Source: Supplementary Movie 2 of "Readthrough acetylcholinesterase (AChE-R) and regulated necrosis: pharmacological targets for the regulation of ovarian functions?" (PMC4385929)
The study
The authors examine acetylcholine and the enzyme that degrades it, acetylcholinesterase, in human and monkey ovary. In primary human granulosa cells, they also test for non-enzymatic actions of AChE-R using ARP, a synthetic peptide of its C-terminus.

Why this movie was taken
It belongs to the live cell imaging of cultured granulosa cells, obtained from follicular aspirates of IVF patients. Cells were treated with ARP (50 ng/ml) or served as controls (untreated, scrambled peptide or heat-inactivated ARP). The supplied caption does not say which treatment this movie shows, so the condition is unsure. Single panel, greyscale transmitted light that looks like phase contrast; no fluorescent marker. Cells sat in glass-bottom dishes in a heated chamber with controlled humidity and CO2. Imaging in these experiments ran for 24 h after stimulation; about 144 distinct frames would fit one every 10 min, but this interval is inferred. No clock or scale bar is visible in the frames shown.

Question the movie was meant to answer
What happens to the shape, spreading and number of the granulosa cells during the observation period under this condition?

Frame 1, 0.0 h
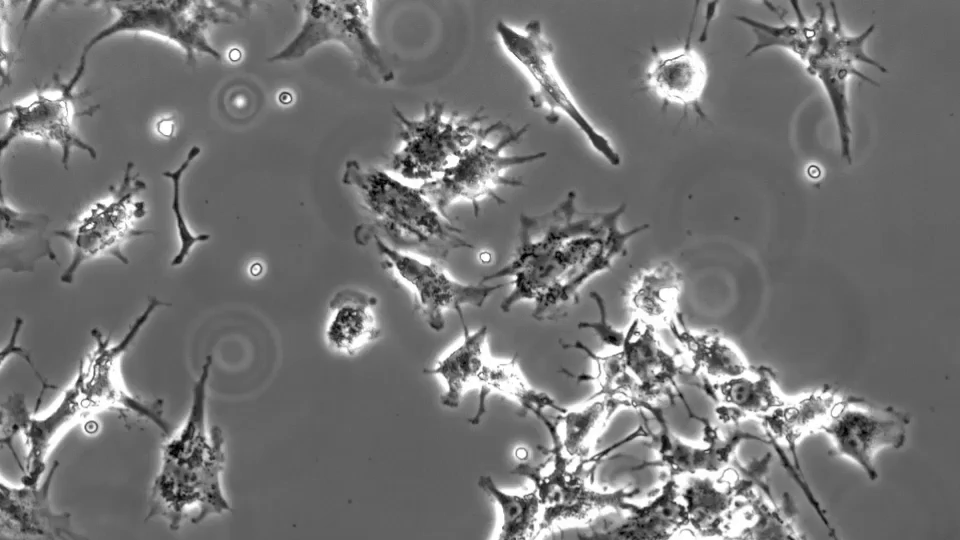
These are human granulosa cells, the steroid-producing cells that surround and support the oocyte. Because they come from IVF follicles after ovulatory stimulation, they are probably luteinizing, shifting toward progesterone production, and the dark granules packing many cell bodies would fit lipid droplets and organelles, though phase contrast cannot identify them. In culture, such cells normally grip the substrate through integrin adhesions, spread by actin-driven protrusion, and reach toward one another. In the ovary, acetylcholine acts as a local signal and acetylcholinesterase ends it; the experiment asks whether the C-terminus of AChE-R, supplied as ARP, affects the cells without any enzymatic activity. Whether this dish received ARP or a control is unknown.

At the start most cells are attached and structurally intact, but spreading is uneven. Several are flattened with spiky or tapering processes, one is a slender spindle, and a dense group is linked by thin extensions, with a clear nucleus and nucleoli visible in one member. A few cells are already compact and bright-edged, one ringed by fine spikes, so they are either incompletely spread or retracting; a single frame cannot say which. Wide cell-free areas leave room to spread, and these rounded cells set the baseline against which later rounding or loss must be judged.

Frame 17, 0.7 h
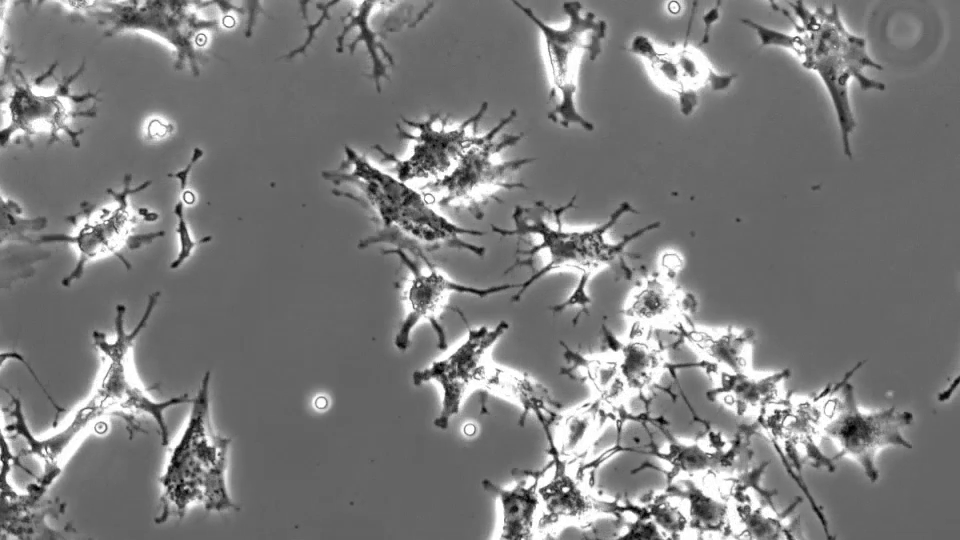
Several granulosa cells are losing their flat margins while their adhesive tips hold, so spread cells become branched. The broad cell above the cluster shows this best: its lamella withdraws in stages, leaving a narrow granular body on forked arms. Its neighbour below also contracts around its arms, and a cell at the upper edge turns from a sheet into branches. Actomyosin contraction, or weakened lamellipodial protrusion between persistent adhesions, probably explains this. The spindle cell instead pulls in its long tail late in the interval and broadens a new foot, which looks like ordinary motility.

The isolated rounded cell is probably in mitosis. It tightens around a dark centre by 0.3 h, becomes lobed with two facing dark masses at 0.5 h, then puts out several feet around two dark bodies by 0.7 h. Blebbing followed by respreading is less likely but not excluded. The cell at the cluster's tip pushes out a smooth, round, refractile bulge from 0.5 h, perhaps a large bleb. A small compact cell left of the cluster is gone by 0.2 h, probably detached. Without a control, none of this can be assigned to ARP.

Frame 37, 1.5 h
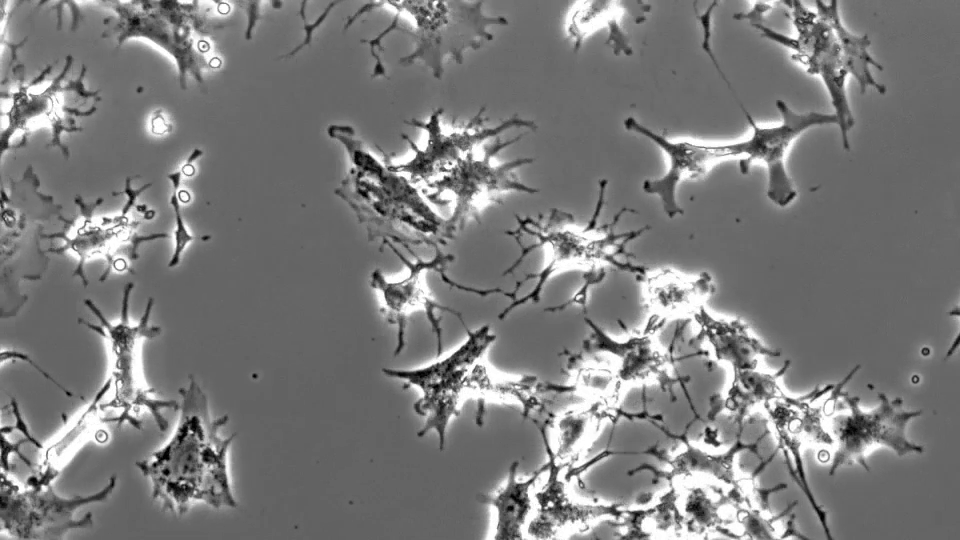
The former rounded cell now looks like a division finishing. By 1.0 h its two bodies have spread on broad feet, and by 1.5 h they pull in opposite directions, leaving only a narrow bridge. Traction from each daughter probably stretches this link toward abscission, further favouring division over blebbing, although the final cut is not seen. Luteinized granulosa cells are usually considered terminally differentiated (PMC3591217), so this smooth, sparsely granular cell may be a less differentiated granulosa cell or another follicular cell type.

The granular cell above the cluster keeps contracting, its body shrinking among thin, beaded, branching arms as adhesions outlast the lamella. At the cluster's tip, the round bulge sinks back into its cell between 0.8 and 1.3 h, so it was a reversible protrusion rather than a shed fragment. Retraction is not universal or one-way: the branched cell at the upper edge rebuilds a flat, scalloped lamella, probably through renewed actin assembly. A neighbouring elongated cell withdraws its tail between 1.2 and 1.4 h and becomes compact. These cells are remodelling, with no clear wave of death.

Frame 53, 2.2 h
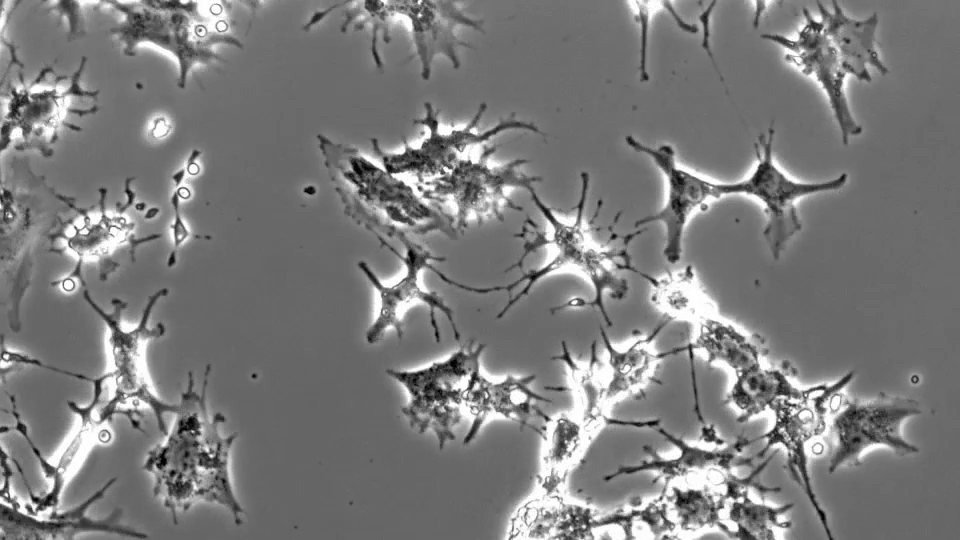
The paired cells now look like two daughters in late cytokinesis. Each has a flattened body, a rounded nucleus has become discernible in both, and a narrow bridge still joins them at 2.2 h. This strengthens the division reading, although abscission is not seen. Each daughter keeps replacing its feet, so traction continues while the link holds.

The cluster is tightening into thick cords. Its lower-left margin draws inward and its cells align, probably because actomyosin tension is transmitted through cell-cell contacts. At its base, a flat cell with a clear nucleus at 1.5 h pulls in, and by 2.0 h a bright, piled-up mass packed with vesicle-like bodies stands there; crowding, blebbing or local injury could each explain it. The cell at the upper tip contracts further, becoming compact and bright-edged by 2.1 h. This could be rounding or partial detachment, but death is not established.

The granular cell above the cluster is not simply collapsing, as earlier notes suggested: between 1.7 and 2.2 h it extends a new arm with a ruffled foot toward the cluster, and its body elongates. The small cell to its left also stretches onto broader arms. Retraction and renewed protrusion therefore coexist, with no widespread cell loss.

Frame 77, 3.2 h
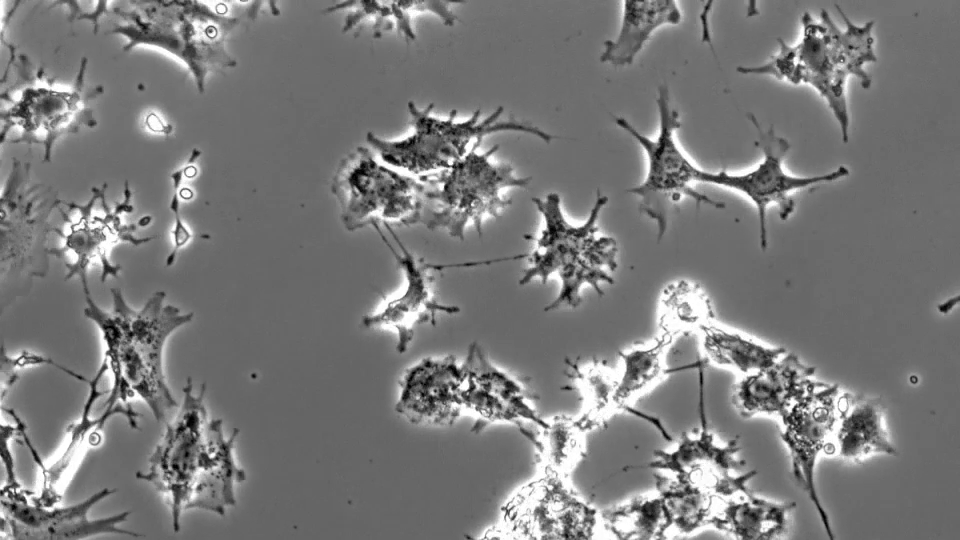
Several granulosa cells are re-spreading rather than continuing to contract. Left of the main cluster, a narrow, rounded-up cell flattens into a broad sheet from about 2.5 h. The granular cell above the cluster withdraws its thin, beaded arms, including the one it had sent toward the cluster, and by 3.2 h it has a flatter body on short, stout feet. It probably replaces long retraction arms with new actin-supported margins. Its thread to the small cell on its left straightens, suggesting tension between them.

The cluster keeps consolidating: the flat cell at its right end shrinks toward its neighbours, and the pair on its left now appears joined to it. The cell at its tip is fully rounded by 2.3 h, fringed with small knobs, and stays so. Mitotic rounding, incomplete detachment and early death all remain possible.

The daughters keep swapping feet, yet their bridge persists, so abscission is still unseen.

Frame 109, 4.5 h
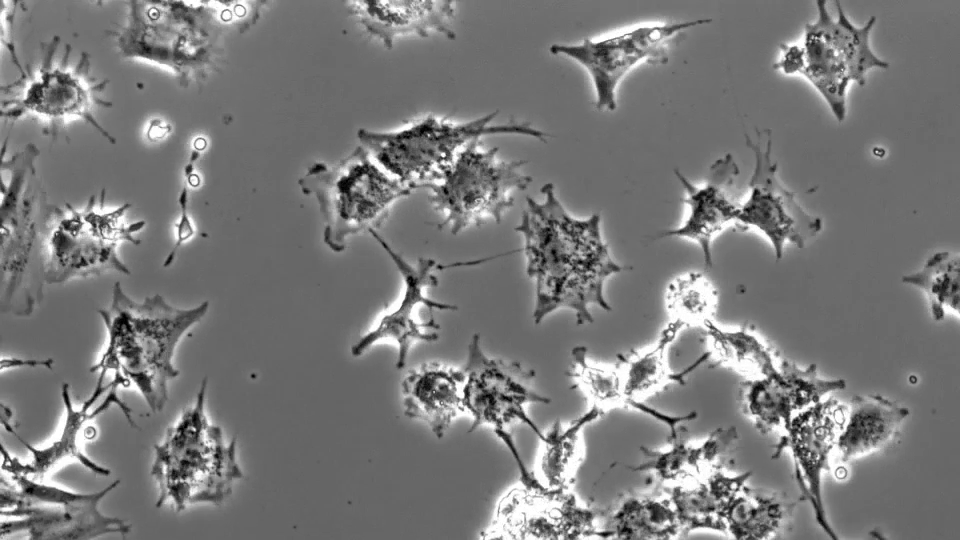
The granular cell above the cluster completes its recovery, flattening steadily into a broad polygon by 4.5 h. Its concave edges between pointed corners suggest that renewed actin protrusion is balanced by contractile tension between adhesions. A compact, spiny cell near the left edge also flattens, so contraction remains reversible.

The presumed daughters stop pulling apart. They swing into line at about 3.7 h, then their link shortens until the bodies lie almost together. Probably feet that pulled outward let go while tension drew the cells inward. Delayed abscission, failed cytokinesis or simple adhesion after an unseen cut are all possible, so late cytokinesis is less secure than I suggested.

The cluster's cords thin. A long process crossing the gap beneath its tip retracts between 3.7 and 3.9 h, and the tip cell's supporting neighbours narrow to slender tethers. That cell has stayed round for over two hours without dividing, making ordinary mitosis less likely; detachment or injury remains unresolved.

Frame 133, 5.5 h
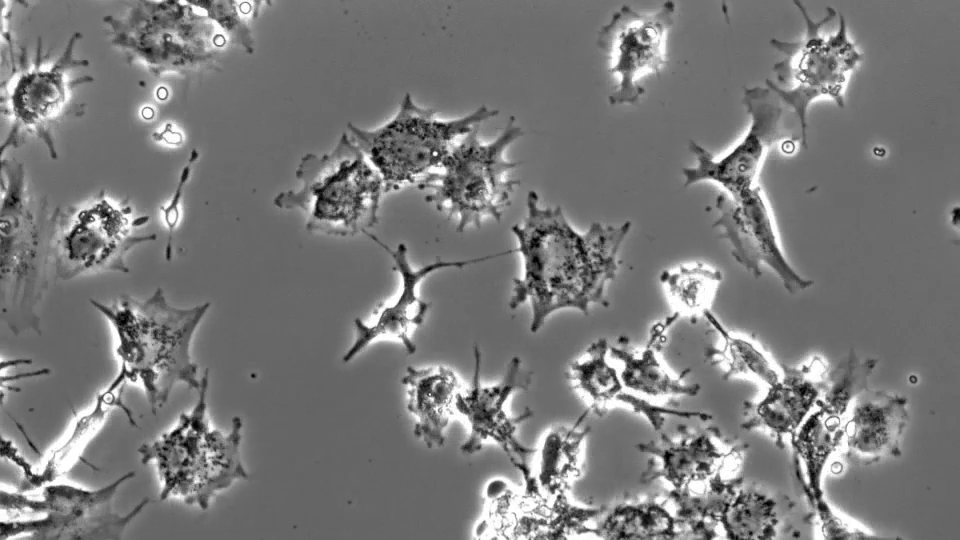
The round cell at the cluster's tip is regaining adhesion. From about 5.0 h it builds a flattened cap on its free side, which widens into a small fan by 5.5 h while two thin tethers still hold it to its neighbours. Renewed actin protrusion probably drives this, making early death less likely and partial detachment with recovery more likely. The two cells on its left tether also flatten from about 5.4 h, revealing a clearer border between them.

At the vesicle-packed base of the cluster, a smooth blister appears at about 4.8 h and swells steadily, darkening in phase contrast, so it is probably thin, fluid-filled membrane lifting off a damaged cell. A swollen vesicle is also possible.

The presumed daughters reverse again. They are closest at 4.7 h, then each builds a broad foot in opposite directions along a new axis, one reaching the spiky cell above by 5.4 h. They still touch at 5.5 h, so abscission remains unresolved.

Contraction continues elsewhere: the triangular cell at the upper edge loses its long tail early, then shrinks quickly after 5.2 h. Two edge cells leave or nearly leave view, which is not evidence of death.

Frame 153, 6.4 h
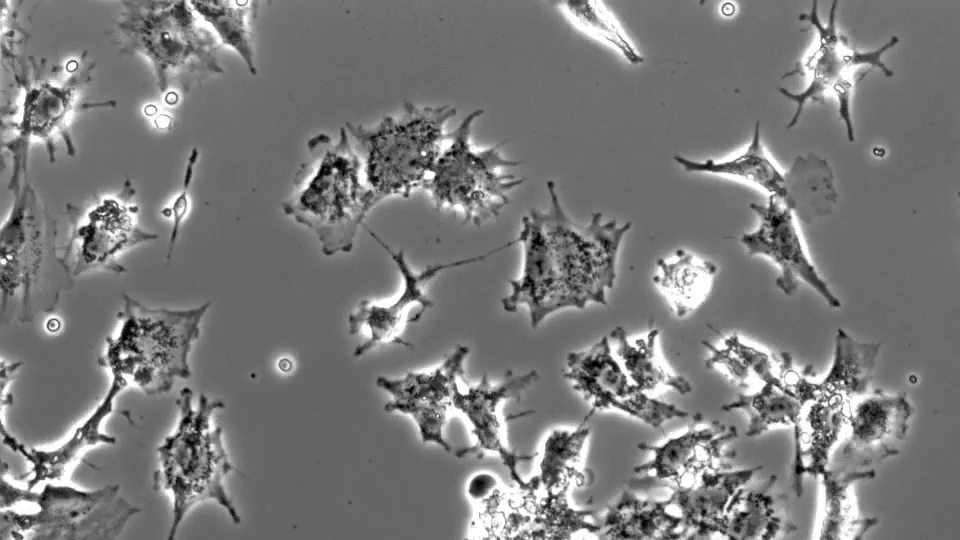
The round cell at the cluster's tip loses its neighbours but not its hold on the dish. Its small fan is withdrawn by about 6.0 h, the left tether parts by 6.1 h and the right one by 6.4 h. Contractile tension probably outlasted the thinning links. The recovery I described at 5.5 h was therefore transient, although the cell barely drifts and keeps short knobs, so it is probably still weakly attached; death is not established.

Its former partners respond differently: the right one retracts to a compact, ragged body after release, while the narrow cell under the left pair broadens. The left pair beside the cluster also re-spreads. The blister at the cluster's base keeps swelling, its radius growing by roughly two-thirds between 5.5 and 6.4 h while its surface stays smooth. Steady inflation fits water entering an injured cell better than ordinary blebs, which usually retract within minutes.

The presumed daughters repolarize again. The upper one drops its foot toward the spiky cell, then sends out a long arm to the left and a thin, rounded lamella on the opposite side by 6.4 h, still touching its sister. That spiky cell contracts into a star of thin arms. The compact cell at the upper edge elongates and moves partly out of view, which suggests migration, not loss.

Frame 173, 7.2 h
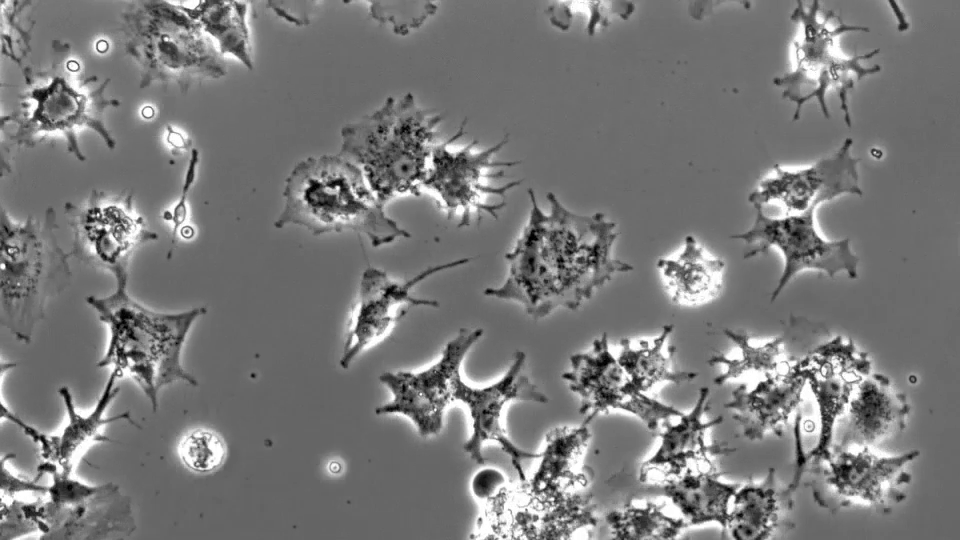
Rounding now takes in another granulosa cell, and quickly. The elongated granular cell at lower left shortens between 6.9 and 7.1 h, then becomes a smooth-edged sphere by 7.2 h, so its remaining adhesions probably released almost together. Mitotic rounding, detachment and early injury all fit; whether it divides, respreads or drifts away should separate them.

The round cell at the cluster's tip stays in place. A neighbour from the pair below touches it with a thin process at 6.8–6.9 h, then withdraws, and no lasting adhesion forms.

The presumed daughters still touch but repolarize: the lower one drops its long tail by 6.7 h and builds a broad side lamella by 7.1 h, while the upper loses its left arm by 7.2 h and keeps the opposite foot. The small cell left of the broad polygonal cell loses both its threads after 7.1 h and becomes spindle-shaped, probably as tension snapped or released them. Meanwhile the leftmost cell of the upper group spreads a scalloped lamella, so actin protrusion remains active.

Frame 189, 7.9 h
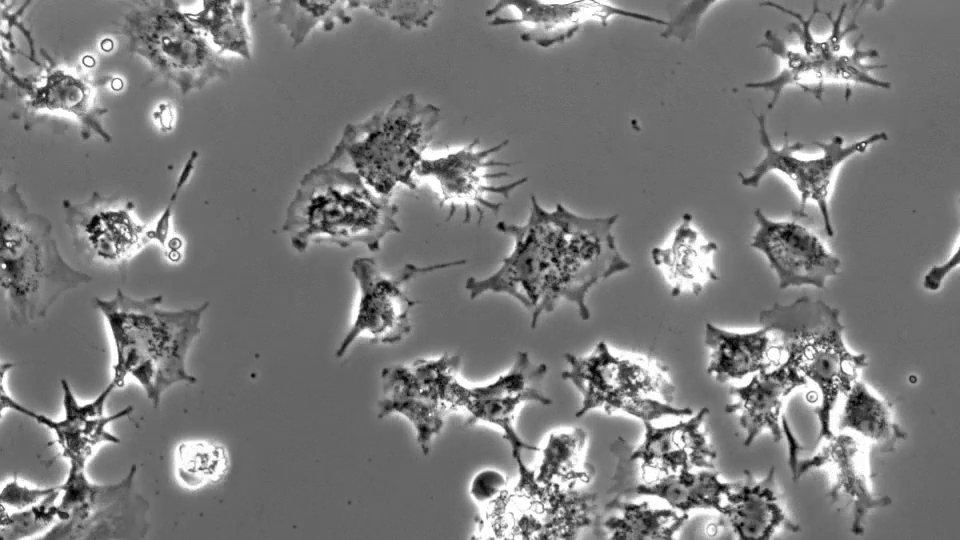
The presumed daughters finally separate. They pull in opposite directions until only a narrow neck joins them at 7.4 h, and by 7.6 h it has given way to fine trailing threads. This could be delayed abscission or rupture of a remaining adhesion; phase contrast cannot tell which. Once released, the upper cell stretches into slender arms, whereas the lower rounds its outline into a compact, still flattened oval.

The newly rounded cell at lower left holds its spherical shape until 7.8 h, then abruptly becomes larger in outline, brighter and lobed at 7.9 h. Cortical blebbing is likely, but it could accompany mitotic exit or early death.

In the right-hand group, a vacuolated cell steadily pushes out a broad, thin lamella, probably by actin assembly, while a cell below it contracts into a bright, narrow body. The cluster's former tip cell stays put, working short feet without re-spreading. Spreading and contraction still occur side by side.

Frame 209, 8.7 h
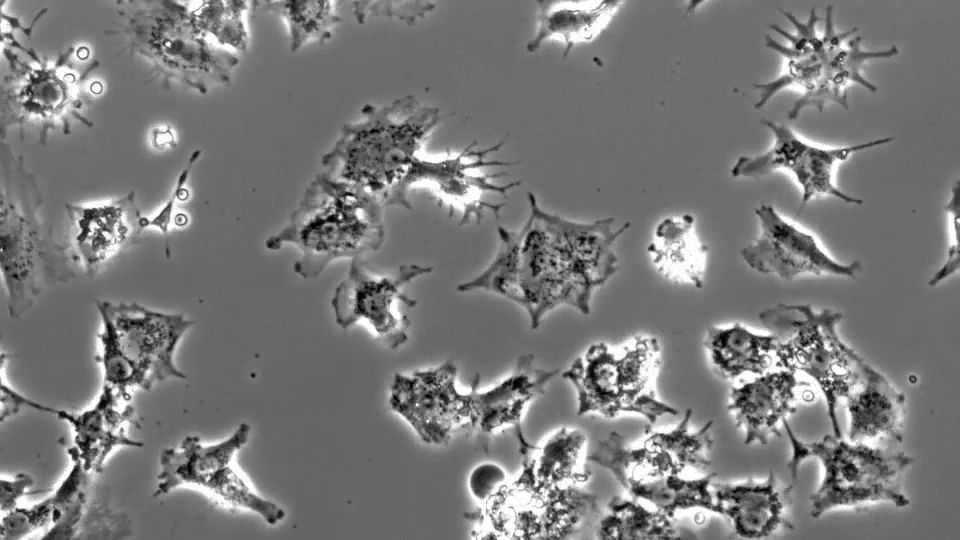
The sphere at lower left is regaining adhesion, which argues against early death and increasingly favours division. It elongates on its first feet by 8.2 h, draws back into a lobed, compact shape at 8.3 h, then flattens quickly from 8.4 h. By 8.7 h the re-spread body is divided by an oblique furrow into two parts, one flattening on broad feet and the other stretching into a tail. The blebbing I suggested at 7.9 h therefore probably accompanied mitotic exit, followed by integrin re-attachment and actin-driven spreading of two daughters that still adjoin. This cell was packed with granules before it rounded, so division is not limited to the smoother cells.

In the right-hand group, the bright, narrow cell also recovers, flattening from 8.2 h into a broad polygon beside its neighbours. The vacuolated cell shifts its protrusion: its upper lamella shrinks to a thin arc after 8.4 h while a new sheet spreads down its flank.

The presumed daughters stay separate bodies but touch again around 8.3–8.6 h through a narrow foot; the lower one polarizes into a tailed cell with a side lamella. The cluster's former tip cell remains round, working short feet, so recovery is not uniform.

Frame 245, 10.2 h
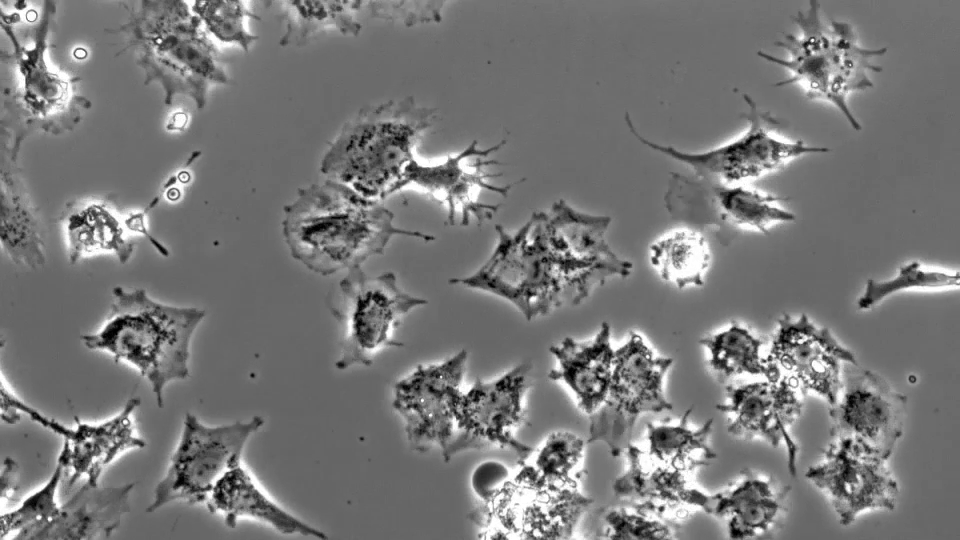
The sphere at lower left now looks like a completed mitosis. The furrow between its two parts becomes a sharp border by about 9.0 h, a nucleus stands out in the flatter part, and by 10.0 h one daughter is a broad polygon and the other a tailed wedge. Chromosomes and abscission were not resolved. A second likely division suggests that some cells here can still proliferate.

Beside the lower cluster, a bright, piled-up body flattens after 9.5 h into two bordered cells. They were probably overlapping neighbours spreading apart, since two bodies were already suggested at 8.7 h. The blister at the cluster's base reaches about two-thirds of the width of the round former tip cell by 9.0 h and then stops growing without bursting.

The earlier daughters regain contact by 9.2 h; the lower then moves under its sister behind a thin lamella, so release did not end their interaction. Elsewhere, the polygonal cell at left loses its cord to its neighbour by 9.5 h. The cluster's former tip cell stays round and knobbed, neither dividing nor spreading.

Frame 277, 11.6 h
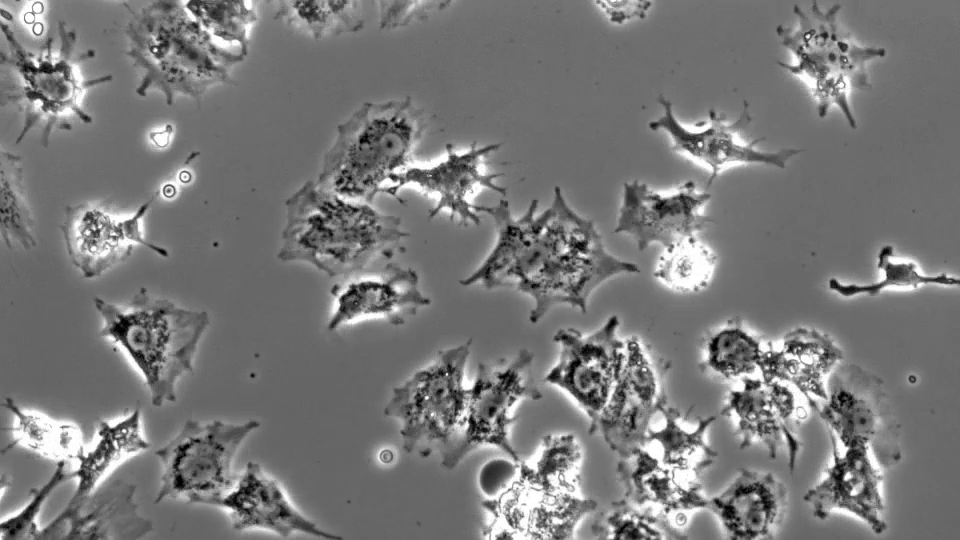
A third granulosa cell, at the left edge, divides in plain view. It has rounded into a sphere by 10.9 h, a dark clumped band across its middle, beside the cord to its spiny granular neighbour, which is reduced to a beaded remnant and then a short stump by 11.4 h. At 11.4 h the sphere is two-lobed, with two parallel dark bars lying apart, one in each lobe. This is what separating chromosomes look like in late anaphase, so cytokinesis is much more likely than blebbing or overlap with another cell. By 11.6 h the bright, two-lobed body is lengthening, with spiky fibres at its outer end as re-attachment begins.

The lower-left pair from the previous likely division stays flattened and in narrow contact, supporting successful daughter spreading.

The earlier daughters repolarize: the upper loses its long tail by about 10.9 h, while the lower withdraws its thin lamella and tail, becoming a compact, granular body against the cluster's former tip cell. That cell still stays round. The polygonal cell at left becomes a wedge, its nucleus behind a broad lamella, while cells in the right-hand group narrow, so contraction and protrusion still coexist.

